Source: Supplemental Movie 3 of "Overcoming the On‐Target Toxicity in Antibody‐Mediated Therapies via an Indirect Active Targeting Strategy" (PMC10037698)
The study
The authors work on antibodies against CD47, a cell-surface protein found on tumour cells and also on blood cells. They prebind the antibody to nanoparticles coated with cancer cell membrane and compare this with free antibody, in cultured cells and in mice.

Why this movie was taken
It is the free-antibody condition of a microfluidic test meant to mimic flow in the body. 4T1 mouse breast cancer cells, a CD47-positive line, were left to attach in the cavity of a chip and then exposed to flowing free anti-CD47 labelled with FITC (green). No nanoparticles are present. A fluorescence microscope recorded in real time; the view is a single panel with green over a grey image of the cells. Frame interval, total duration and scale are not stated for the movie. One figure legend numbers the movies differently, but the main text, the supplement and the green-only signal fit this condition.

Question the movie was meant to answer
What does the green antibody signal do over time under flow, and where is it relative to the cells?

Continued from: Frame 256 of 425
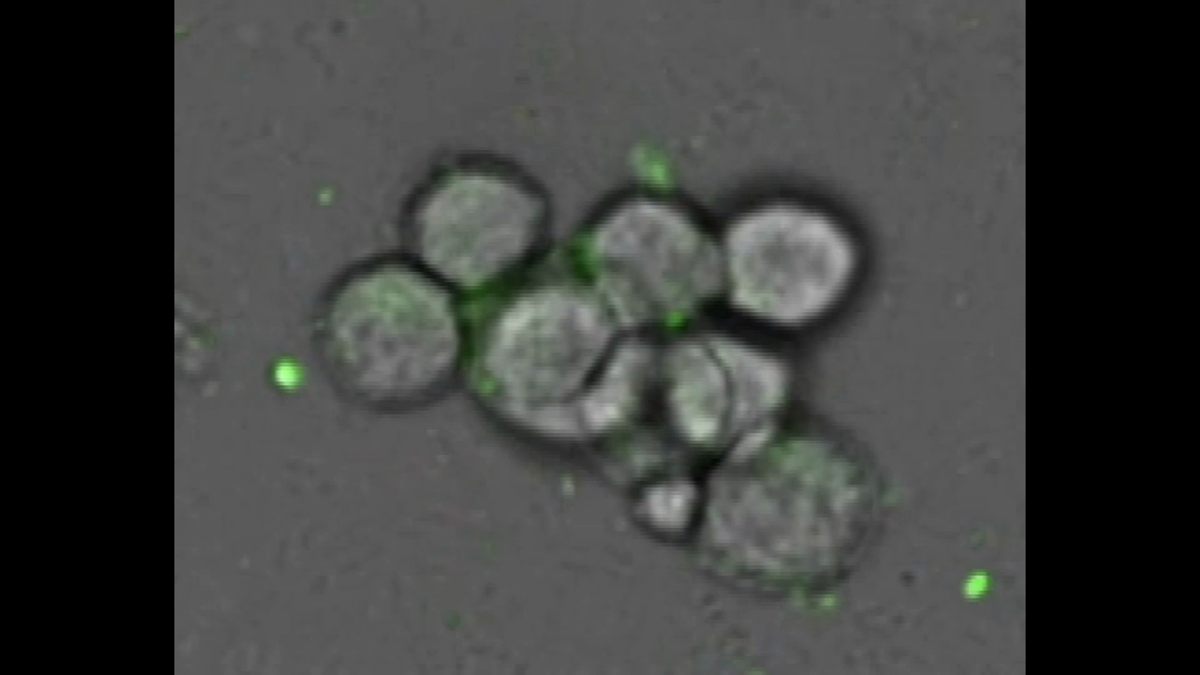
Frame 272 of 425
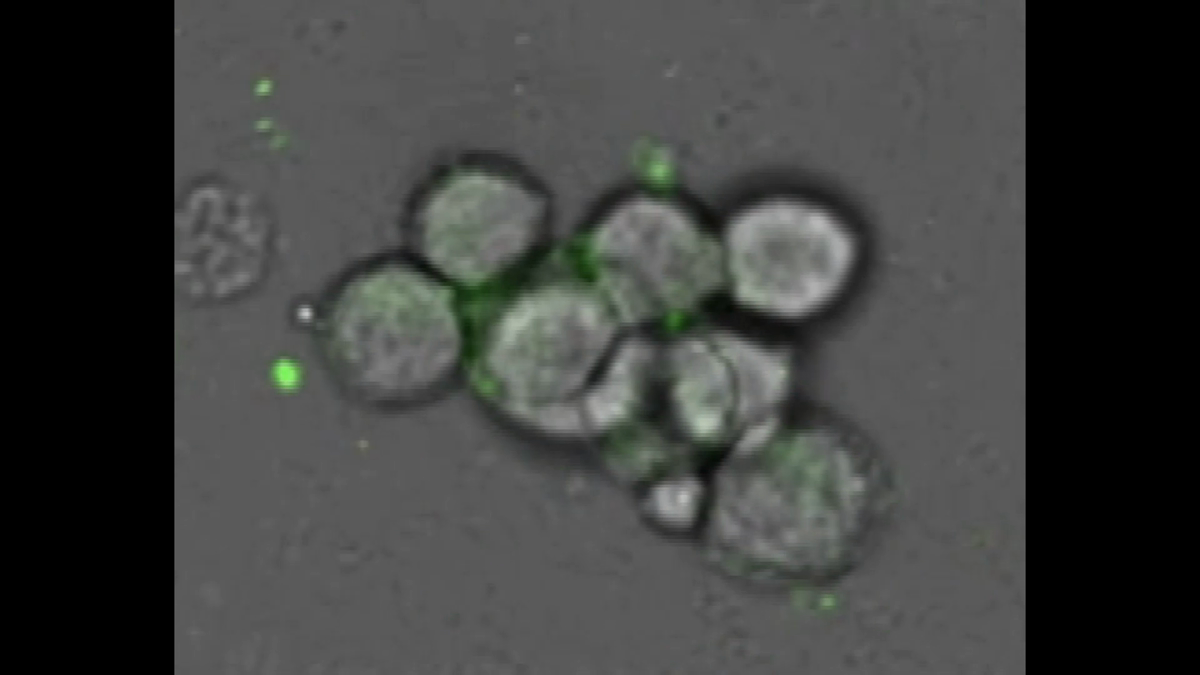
Free antibody holds on the cell faces while another flow pulse tilts the loosely attached part of the cluster. Late in the interval the lower right-hand cell, the small refractile body and the right-hand cell all shift the same way by a few per cent of a cell diameter, and the upper central cell shifts slightly. A shared push by flow explains this better than one cell rolling by itself. On the lower right-hand cell the FITC mottling stays on the upper face but reaches farther down, with slightly less in the upper part, more likely tilt or redistribution than new binding. The dots below it do not follow, and a gap opens between them and the membrane, so they are probably stuck to the chip floor.

The pale body beside the refractile one brightens by about half and the upper left-hand cell gains a little, while the cleft pools gain slightly. No continuous rim forms.

With the pulse, the granular, cell-sized body swings fully into view without clear FITC over its grey image, and the bright body's grey image moves to the left-hand cell while its FITC stays at rest. Both fit one moment of displacement caught in one channel only.

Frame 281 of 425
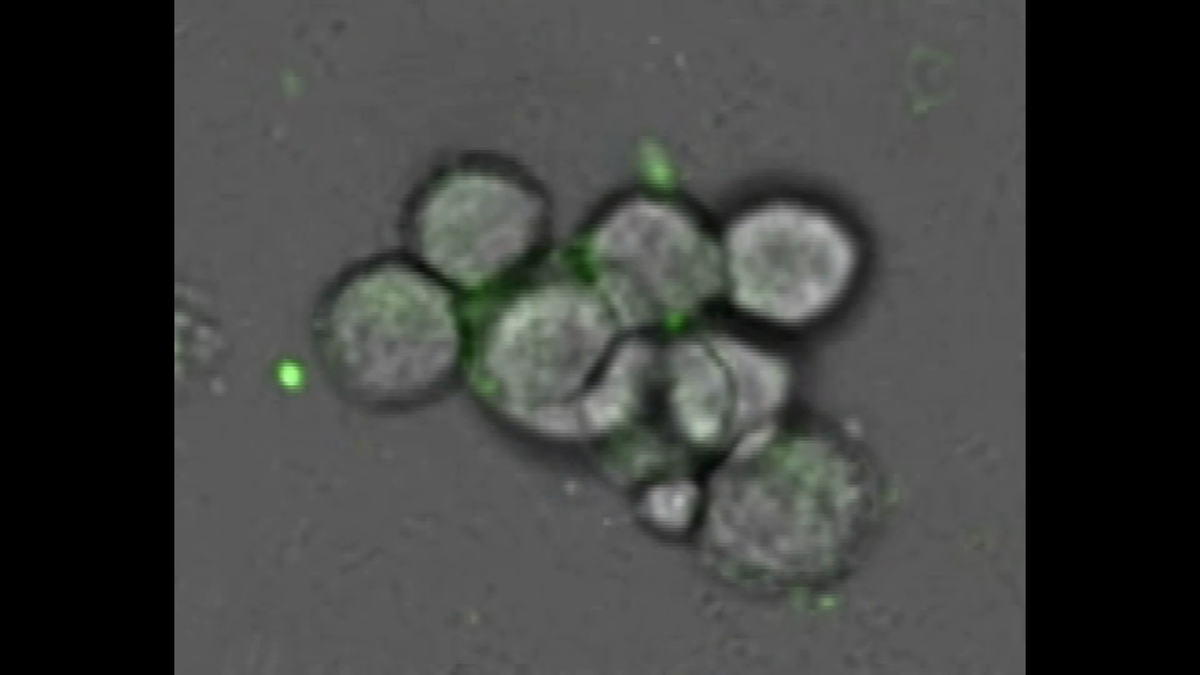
The cluster relaxes after the flow pulse and keeps its antibody pools through the scene change. The right-hand and lower right-hand cells and the small refractile body settle back together, and the granular body swings largely out of view. On the lower right-hand cell, FITC mottling gathers again on the upper face, toward its contact with the cluster, and thins farther down; because this reverses the last shift as the cell moves back, tilt explains it better than new binding. The dots below this cell stay put, supporting attachment to the chip floor.

The left-hand, upper left-hand and central cells hold their mottling. The right-hand cell shows faint speckle on its face; it is weak, but this cell's signal has been creeping up, so slow labelling is possible. The cleft pools hold with a slight gain, and no continuous rim forms.

Elsewhere, flow replaces loose material: most of the particles beyond the left-hand cells clear, and a faint FITC ring appears far from any cell, probably an out-of-focus aggregate or vesicle. The plume swings into one streak but stays attached.

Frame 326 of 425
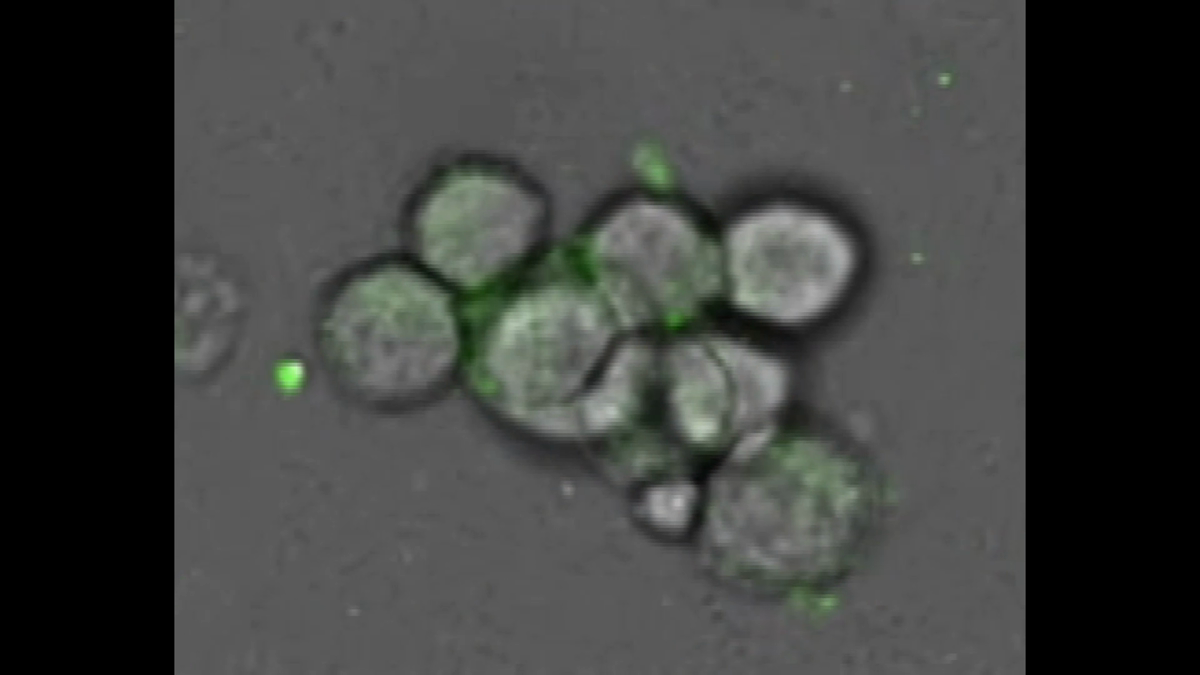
Antibody keeps accumulating slowly on the cells and in their contacts, although still without a continuous CD47 rim. Averaged over the larger cells, face signal rises by about a quarter: the upper left-hand cell and the central cell by roughly a third to a half, the lower right-hand and left-hand cells less. The pool in the sheltered junction gains too, and FITC spreads over the lower part of the upper central cell. A gain shared by several cells and kept from scene to scene is what slow binding to CD47 would give; uptake into the cells or trapping in clefts could contribute.

A compact FITC spot appears over the right-hand cell, stays through one held scene, then clears, as expected for a particle passing or touching without firm capture. A large aggregate beyond that cell is equally brief. The bright body's FITC moves toward the left-hand cell while its grey image stays behind, then the two overlap again, as one swaying particle with channel lag would show.

A faint FITC haze appears with the granular body at the same moment. It may be a loosely attached, perhaps damaged cell rocking in the flow and carrying some antibody.

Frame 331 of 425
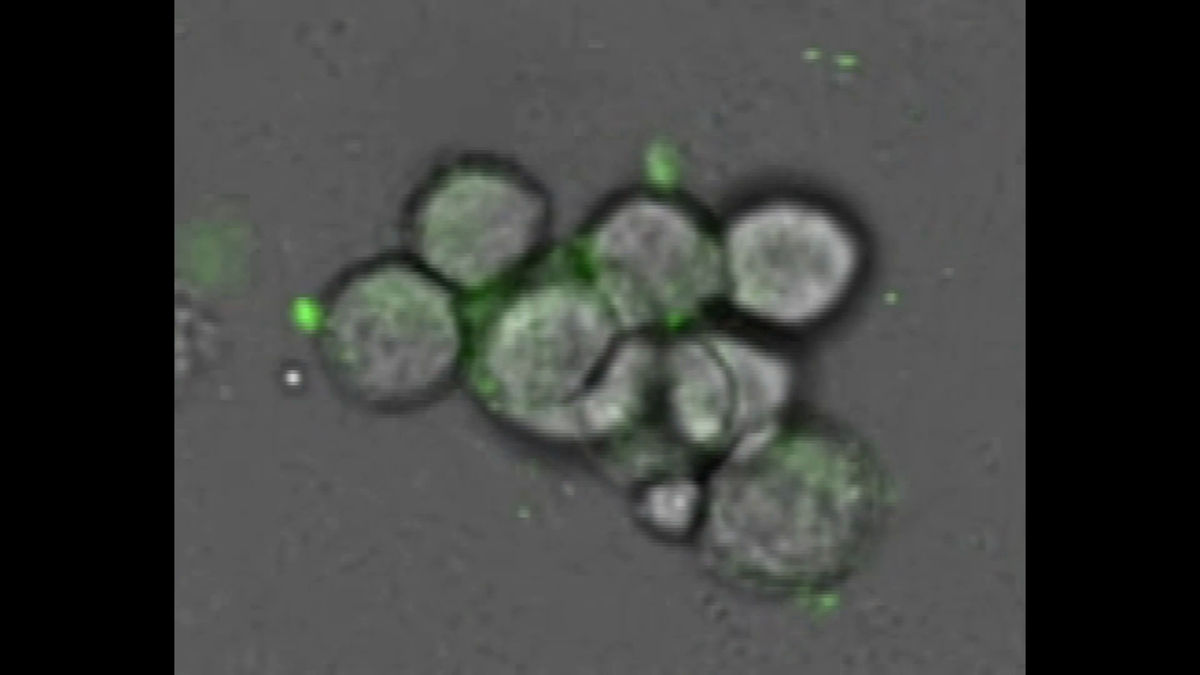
The cluster's antibody pools stay as they were while flow swings the loosely held bodies beside it. The bright body's FITC now touches the left-hand cell's outer edge, but its grey image remains at the usual spot; given its earlier retreats, this is another passing contact rather than capture.

A diffuse, roughly cell-sized FITC haze also appears beyond that cell, displaced from the granular body in the same direction as the bright body's FITC from its grey image. The two bodies may be swaying together between channel exposures, in which case the haze is the granular body's own signal. A damaged cell could take up or trap antibody nonspecifically, so this would not show CD47 binding, and an out-of-focus aggregate remains possible.

The plume swings upright but stays attached, and small particles turn over. Face mottling and cleft pools hold; a small speck on the left-hand cell's face is too faint to count as a gain, and no continuous rim forms.

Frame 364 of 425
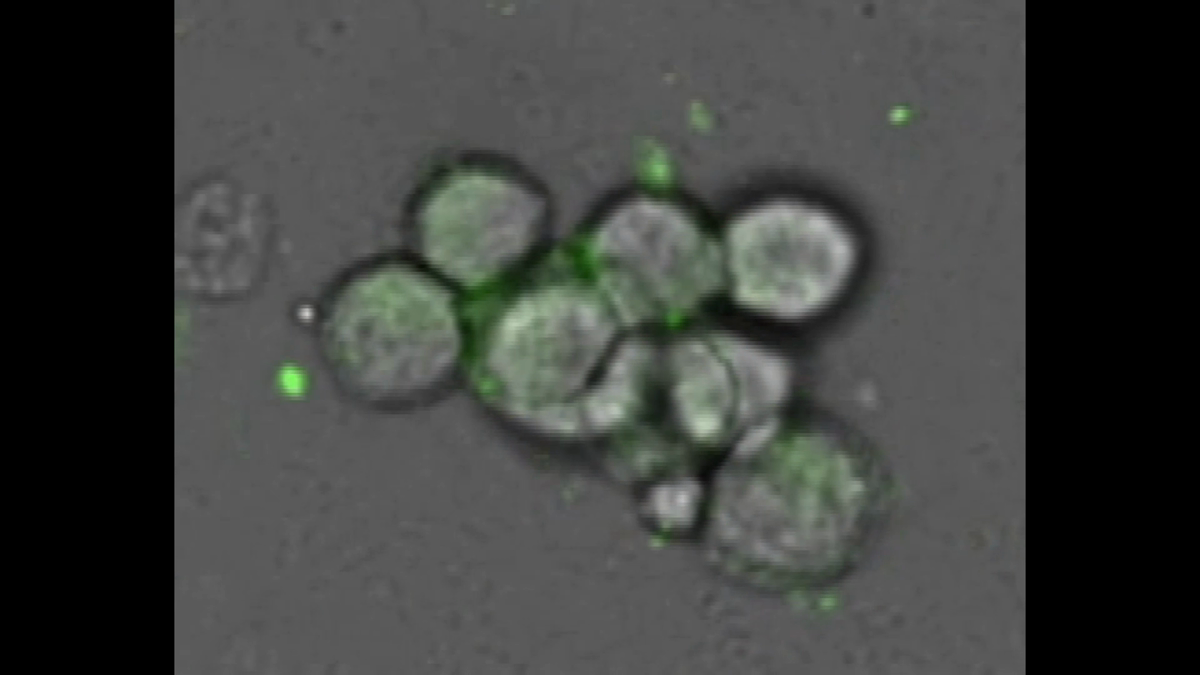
The cells gain antibody on nearly every face while flow rocks the loosely attached material. Face signal rises by about a third: the lower right-hand, left-hand, upper left-hand and central cells each brighten, the pale bodies gain, and the right-hand cell, weakly labelled until now, nearly doubles. The main cleft pool hardly changes by comparison, so labelling now grows mainly on exposed surfaces. That pattern favours slow binding to CD47 across the cells over simple trapping in sheltered gaps, though internalised antibody could look similar. No continuous rim forms.

Pulses in the flow probably move the loose bodies together. The bright body's FITC swings to the left-hand cell and back, and each time it swings the haze reappears and the plume stands upright; when it returns, the haze goes and the plume leans. At the end the mismatch reverses: the bright body's grey image and the granular body have swung over, and the right-hand and lower right-hand cells shift as well, while the FITC stays back. This strengthens the idea that the haze is the granular body's own label, seen at a different moment from its grey image, though it cannot show specific CD47 binding.

A small FITC arc at the upper left-hand cell's outer edge and a spot beside the right-hand cell both clear, so neither was captured.

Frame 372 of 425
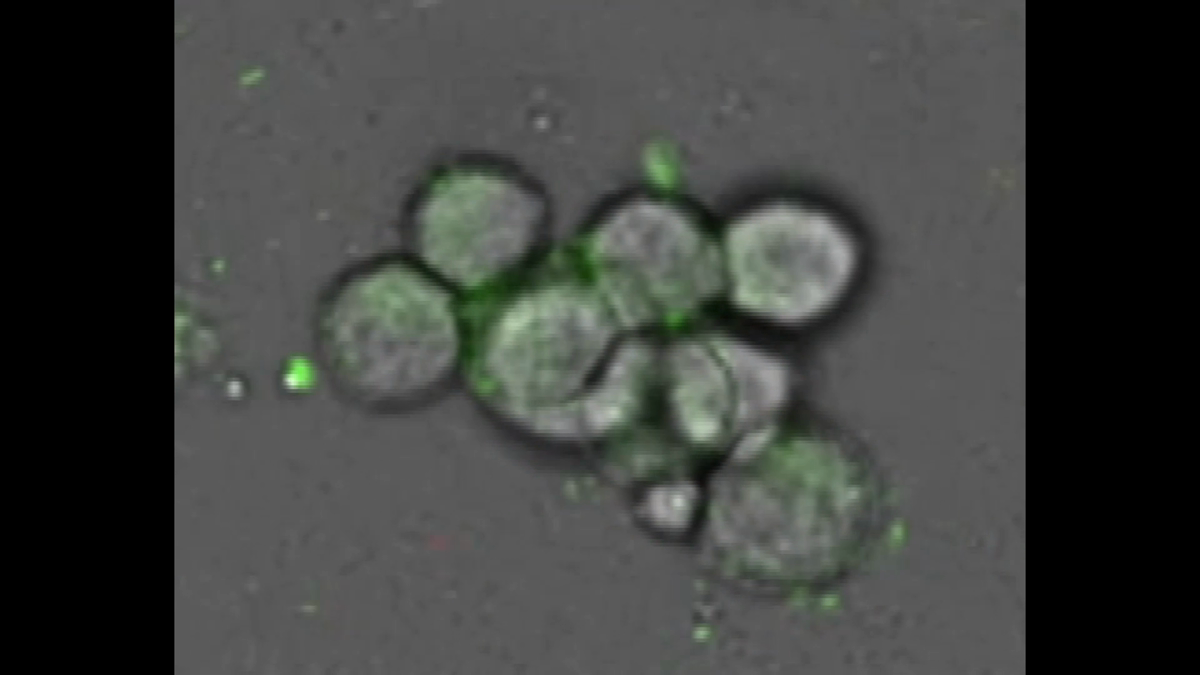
The cells keep their recent antibody gains through the next flow-driven rearrangement, with no step toward a continuous rim. The lower right-hand cell's FITC mottling strengthens very slightly, and the right-hand, upper left-hand and central cells hold theirs. The left-hand cell dims a little; a change in tilt or focus, or loss of loose material, could explain this. A small bright spot now sits at the lower right-hand cell's outer edge; similar spots have cleared, so it is too new to call captured.

The displaced cells and loose bodies settle back. The bright body's FITC and grey image nearly coincide at the usual spot, and the granular body's grey texture now overlaps faint FITC at its usual place. This agreement supports lag between channels and suggests the haze is the granular body's own label, though not necessarily CD47-bound antibody. The plume stands more upright while the bright body stays off the cell, so their movements are not tightly linked.

Small particles beyond the cluster clear and others replace them; the cleft pools persist.

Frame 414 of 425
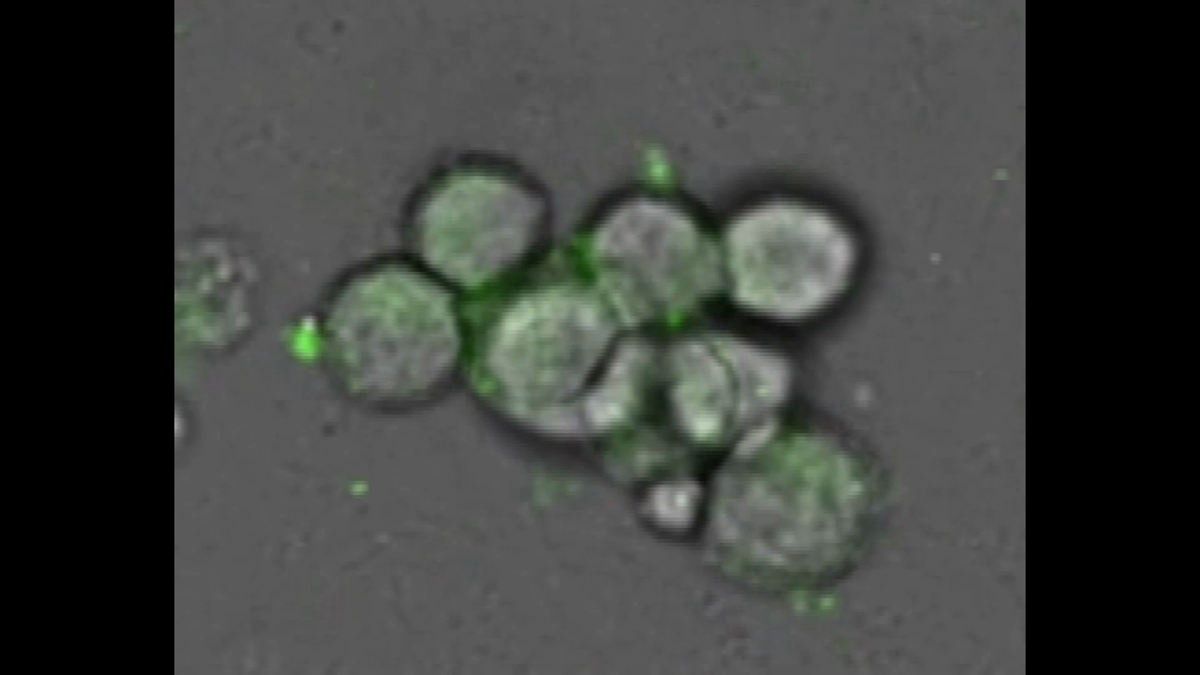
Free antibody continues to accumulate slowly on the cell faces as the movie nears its end, while the clefts have almost levelled off. Face signal rises by nearly a fifth: the lower right-hand, left-hand, upper left-hand and central cells and the pale bodies all gain, and the right-hand cell gains a little. The cleft pool increases by only a few per cent. Antibody is therefore still being retained on exposed membrane, as slow CD47 binding would predict, but the label remains mottled without a continuous rim. The new spot at the lower right-hand cell's outer edge cleared early, so it was not captured, while the dots stuck below that cell remain. A burst of particles passes beyond the cluster and is gone by the next scene.

The loose bodies swing twice. First only their grey images move toward the cluster; after both settle back, the bright body's grey image and FITC move in together and nearly meet at the left-hand cell's edge. The granular body swings in too, now with FITC over part of its grey texture. This supports channel lag and the haze being its own label, though uptake or trapping in a damaged cell remains as likely as CD47 binding. Earlier retreats make lasting capture of the bright body doubtful. The plume narrows but stays attached.

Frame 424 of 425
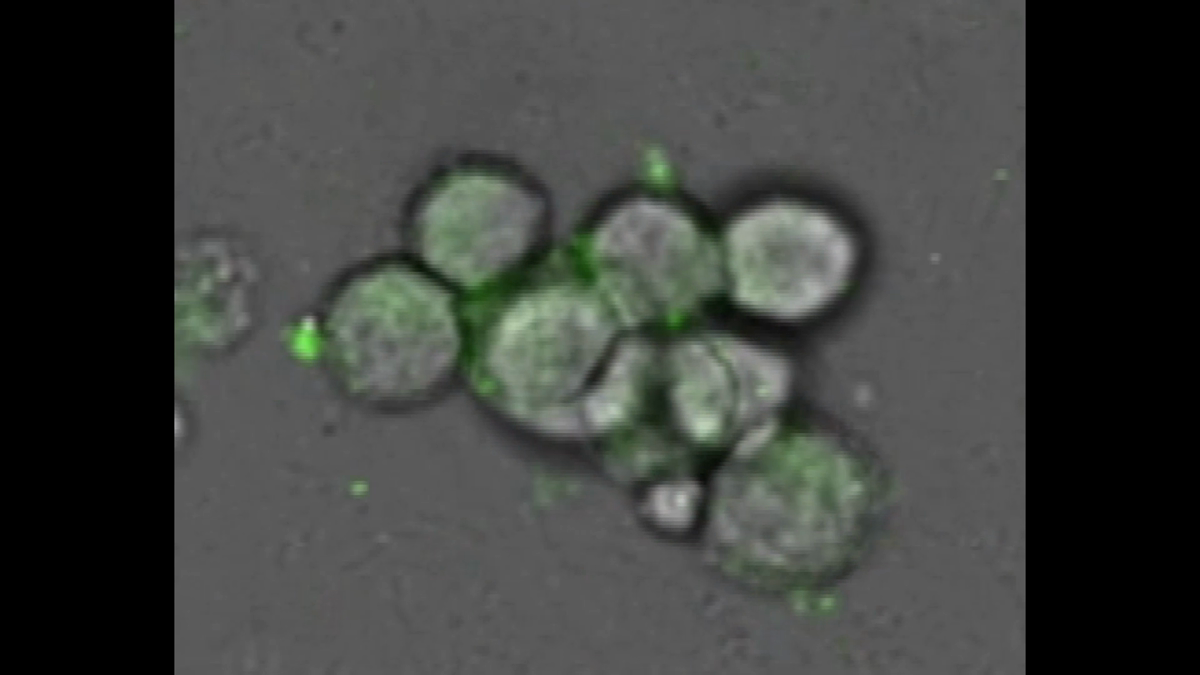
The system shows no change over this interval. Even free particles and the bright body beside the left-hand cell stay exactly in place, so this is one held image, and the stillness says nothing new about retention. Whether the bright body would stay on the left-hand cell or retreat again is left untested.

The movie therefore ends with antibody on every larger cell of the cluster: mottled FITC covers most of most faces, the clefts are more than twice as bright as at the start, and the brightest signal still sits on loose or tethered bodies. Because open background and the fixed dots below the lower right-hand cell rose far less in proportion than the faces, a general brightening does not explain the gain; slow retention of antibody, probably much of it on CD47, does. The absence of a continuous rim may reflect low occupancy, clustering of the label, or a focal plane and dim label that blur it. Internalisation is not excluded, though no clear build-up of internal spots supports it. The movie alone cannot say how much of the signal is CD47-bound rather than trapped.

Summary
CD47 on 4T1 cells can hold antibody delivered by flow, while unbound molecules wash past, so lasting FITC reports retention. At frame 76 the round, clustered cells had signal mainly in clefts and at a few edge spots. Between frames 111 and 145 one labelled body crossed the upper central cell, lodged in a cleft and was mostly lost by 155, so it was not binding. Faint face mottling began around frames 155–178, roughly doubled on most cells between 226 and 239 as a burst of particles passed, and kept rising to the end. Mean face signal was near zero at the start and at frame 424 was nearly five times its level at 226; cleft signal rose about 2.4-fold over the movie and almost levelled off. Background did not rise, and fixed dots and the plume gained much less, so general brightening is unlikely. Flow pulses repeatedly tilted the loosely held cells, but face labelling outlasted them. Particles passed without firm capture. Each image is held for about eight frames and there is no clock, so rates cannot be given.

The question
Under flow, free FITC antibody binds or is retained progressively: first in clefts between cells (frames 76–145), then as mottling over the faces of all the larger cells (239–424), without a continuous rim. The brightest signals stay off the cells, in mobile particles or tethered bodies. In the paper's CD47-knockout movie, where antibody arrives on nanoparticles, cell faces stay at background while one cleft carries a spot that does not grow. This supports CD47-dependent labelling of the faces and suggests that clefts can trap antibody without CD47, but delivery and display differ, so it is not a matched control. Focal depth and internalisation remain unresolved. The nanoparticle movie on CD47-positive cells already shows strong FITC in its first image, so the two cannot be compared for binding speed.

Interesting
1. Neighbouring cells label at different times and strengths. At frame 424 the upper face of the lower right-hand cell is brightest; the right-hand cell stayed weak until about 331, then nearly doubled by 364. CD47 abundance, membrane damage, focus or local flow could differ. The difference is clear, its cause uncertain. Test with a viability dye, isotype control, CD47-knockout cells under free antibody, and z-stacks.

2. Clefts hold antibody from frame 76 to the end but gain little late, when faces still brighten. Shelter may slow washout, facing membranes may allow rebinding, or the pool may be near saturation. Persistence is clear; specific binding is uncertain. Test with antibody-free washout, an inert tracer, competing unlabelled antibody and isolated cells.

3. The plume beside the upper central cell and the granular body both carry FITC while moving, and the plume stays attached throughout. The granular and bright bodies swing together with flow pulses, with FITC and grey images out of step, which fits channels exposed in sequence. They may be membrane remnants or a damaged cell that takes up antibody, diverting it from intact cells. Attachment of the plume is likely; identity is a guess. Test with membrane and death dyes, plus simultaneous two-channel imaging.

